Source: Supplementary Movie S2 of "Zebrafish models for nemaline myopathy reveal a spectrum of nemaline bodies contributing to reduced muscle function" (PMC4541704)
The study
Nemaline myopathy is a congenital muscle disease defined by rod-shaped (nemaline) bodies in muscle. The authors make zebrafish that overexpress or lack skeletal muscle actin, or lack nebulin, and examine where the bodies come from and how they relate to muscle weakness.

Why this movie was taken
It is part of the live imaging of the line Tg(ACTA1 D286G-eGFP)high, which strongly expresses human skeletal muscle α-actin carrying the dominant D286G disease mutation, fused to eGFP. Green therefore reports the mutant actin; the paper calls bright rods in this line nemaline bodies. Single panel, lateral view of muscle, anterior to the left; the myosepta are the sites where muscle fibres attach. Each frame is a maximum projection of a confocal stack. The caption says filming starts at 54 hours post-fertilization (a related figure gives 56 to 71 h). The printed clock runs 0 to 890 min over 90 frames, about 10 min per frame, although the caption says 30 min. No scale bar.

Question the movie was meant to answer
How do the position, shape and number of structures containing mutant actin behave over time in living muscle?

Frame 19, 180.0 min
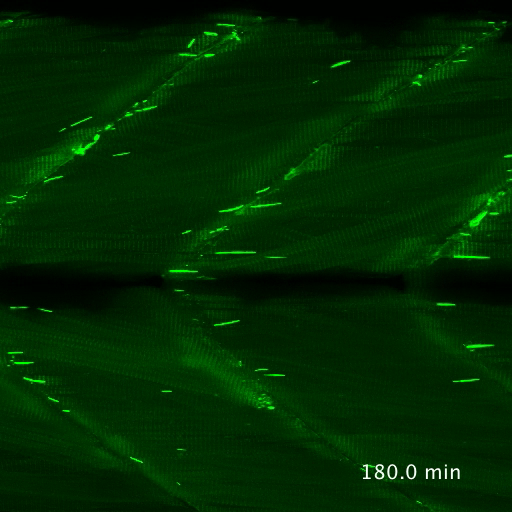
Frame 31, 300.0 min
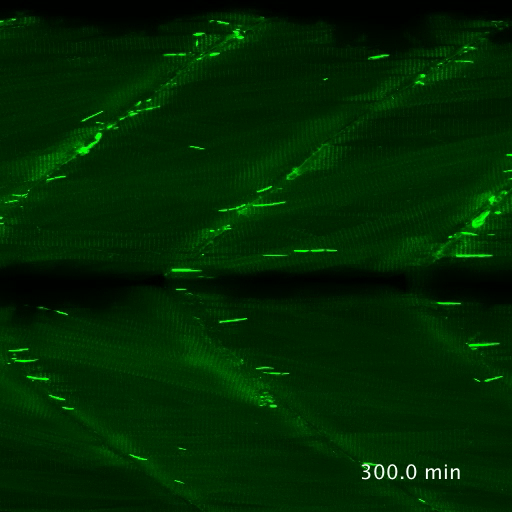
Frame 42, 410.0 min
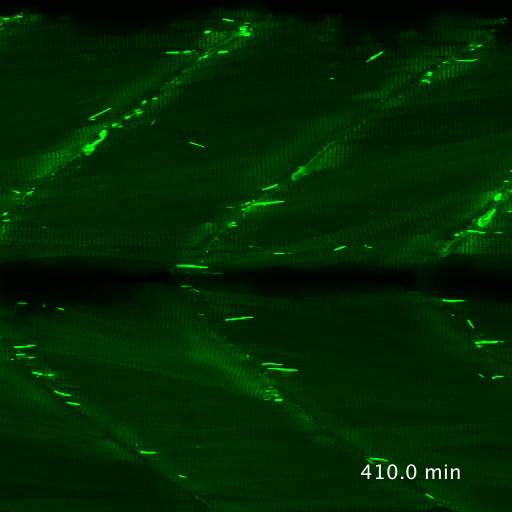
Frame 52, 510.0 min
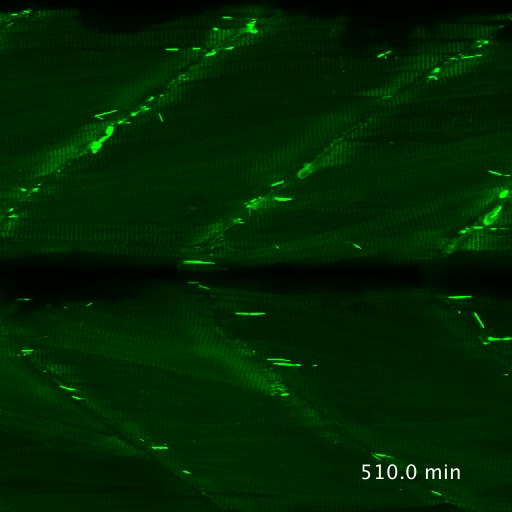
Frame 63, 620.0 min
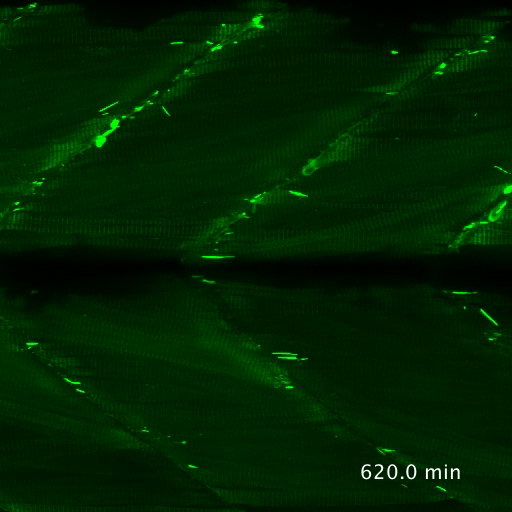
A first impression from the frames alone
Mutant actin outlines pale-centred compartments, one with bright streaks inside. Seen: the middle bulb is a rounded outline continuous with the end of a striated fibre and remains to the last frame. The posterior body starts solid, gains a pale centre by about 400 min, shows a bright inner streak by about 480-550 min and later holds several bright streaks. Inference: an outline with internal structure does not fit simple solid aggregates. It could be an infolded or partly retracted fibre end, a membrane compartment coated with actin, or a cage of rods. If fibre ends, these bulbs might mark a failing muscle-tendon junction.

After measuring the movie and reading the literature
Two actin clumps at muscle ends look hollow
In one live fish making a disease form of muscle actin, two of the four clumps examined closely at muscle attachments came to look like bright outlines around a dimmer centre, one with a bright streak inside.

What cannot be tested comes first. The movie has one label and only maximum projections, so whether these bodies are true shells, membrane pockets or overlapping strands cannot be settled. Single planes, a membrane label and electron microscopy are all missing.

What is seen: fish that strongly express D286G actin-eGFP lose early rods and gain bright clumps where muscle fibres attach. In this one fish, two of four clumps viewed closely become bright outlines around a dimmer centre; the other two do not visibly, though clipping could hide it. The middle bulb is joined to a striated fibre end throughout. It starts as an open C, and enclosure rises from 0.56 of directions at frames 13-17 to 0.81-0.94 from frame 57 on. Raw pixels at frame 72 show a rim near 144, a centre of 62-79 and muscle near 40. The posterior body starts compact, is slightly pale inside by frame 18, and from about frame 46 holds an inner streak that later breaks into about two pieces.

Three automatic measures did not support this cleanly. Object segmentation missed the middle pale centre, enclosed-hole depth was mostly at control level, and a global detector missed the bulb. Poor masks and windows explain much of that, but weak points in the rim are real, so full closure is not shown. The supporting tracks used centres picked by eye.

Wild-type S4, at the same stage, shows one C-shaped aggregate around a paler centre, but it fills in. So curved aggregates do not need the mutation, and lasting pale centres were seen only here. The other four movies are too young and too coarse to test.

The source paper already marks both bodies as globular aggregates in Fig. 3a, where the middle one is visibly pale-centred at 71 hpf, and says rod protein can be 'encapsulated' in aggregates. Passages read do not describe the internal form. What remains new is that detail and its timing.

The best reading, inferred, is an aggregate inside the fibre end with actin at its edge or in folded sheets (about 55%). Membrane infolding and overlapping strands remain real rivals. A failing attachment is poorly supported: by eye no gap opens and striations persist, and the detached fibres described in PMC6858319 hypercontract.

So 'not a simple solid clump' holds in projection for two bodies in one fish; the proposed failing muscle-tendon junction does not follow. The cheap next check is single planes from the original stack.

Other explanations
1. Actin-coated infolding of the fibre-end membrane, or matrix pushed into the fibre end: about 17%. For: position at the attachment, smooth rim. Untested: no membrane label.
2. Separate strands or rods at different depths that outline a space only in projection: about 15%. For: maximum projection; incomplete rim; rod-like inner streak. Against: the middle outline persists about 5 h (frames 61-89).
3. Nucleus, vacuole or autophagosome excluding actin: about 8%. For: round pale core. Against: about 2 um across is small for a nucleus (inference). Untested: no label.
4. Partly retracted fibre end, failing attachment: about 4%. Against, by eye only: no gap opens, striations persist, the bulb stays at its myoseptum. The detached fibres of PMC6858319 hypercontract.
5. Clipping, fading or compression: about 1%. The pale centre is clearest with no clipped pixels.

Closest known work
Nearest: PMC4541704 (source; passages and figures opened). Same two bodies, called globular aggregates, and said to encapsulate rod protein. Left as new: only the pale-centred outline and inner streak, and their timing.
PMC3235150 (passages opened): D286G-EGFP mouse with EGFP aggregates, rods, autophagosomes and ringbinden in fixed muscle; no hollow fibre-end aggregate in the passages read.
PMC6858319 (passages opened): live lama2 zebrafish fibres detach, hypercontract and can reattach; whole-fibre detachment is not seen here.
PMC2657152, PMC9271256, PMC4257009, PMC6446495: search openings only, not opened; not checked for hollow aggregates.

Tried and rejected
Whole-object rim/core segmentation: did not show the pale middle centre and was mixed for the posterior; kept only for clipping. Hole-filling depth: mostly at control level, windows contaminated. Global pocket detector: found gaps between aggregates and missed the target, so its zeros elsewhere are not absence. Tracking before frame 13 (middle) and 41 (posterior): wandered, unused. Bright-pixel control in a check needed bright centres, so it is weak. Failing muscle-tendon junction: no gap or retraction seen by eye.

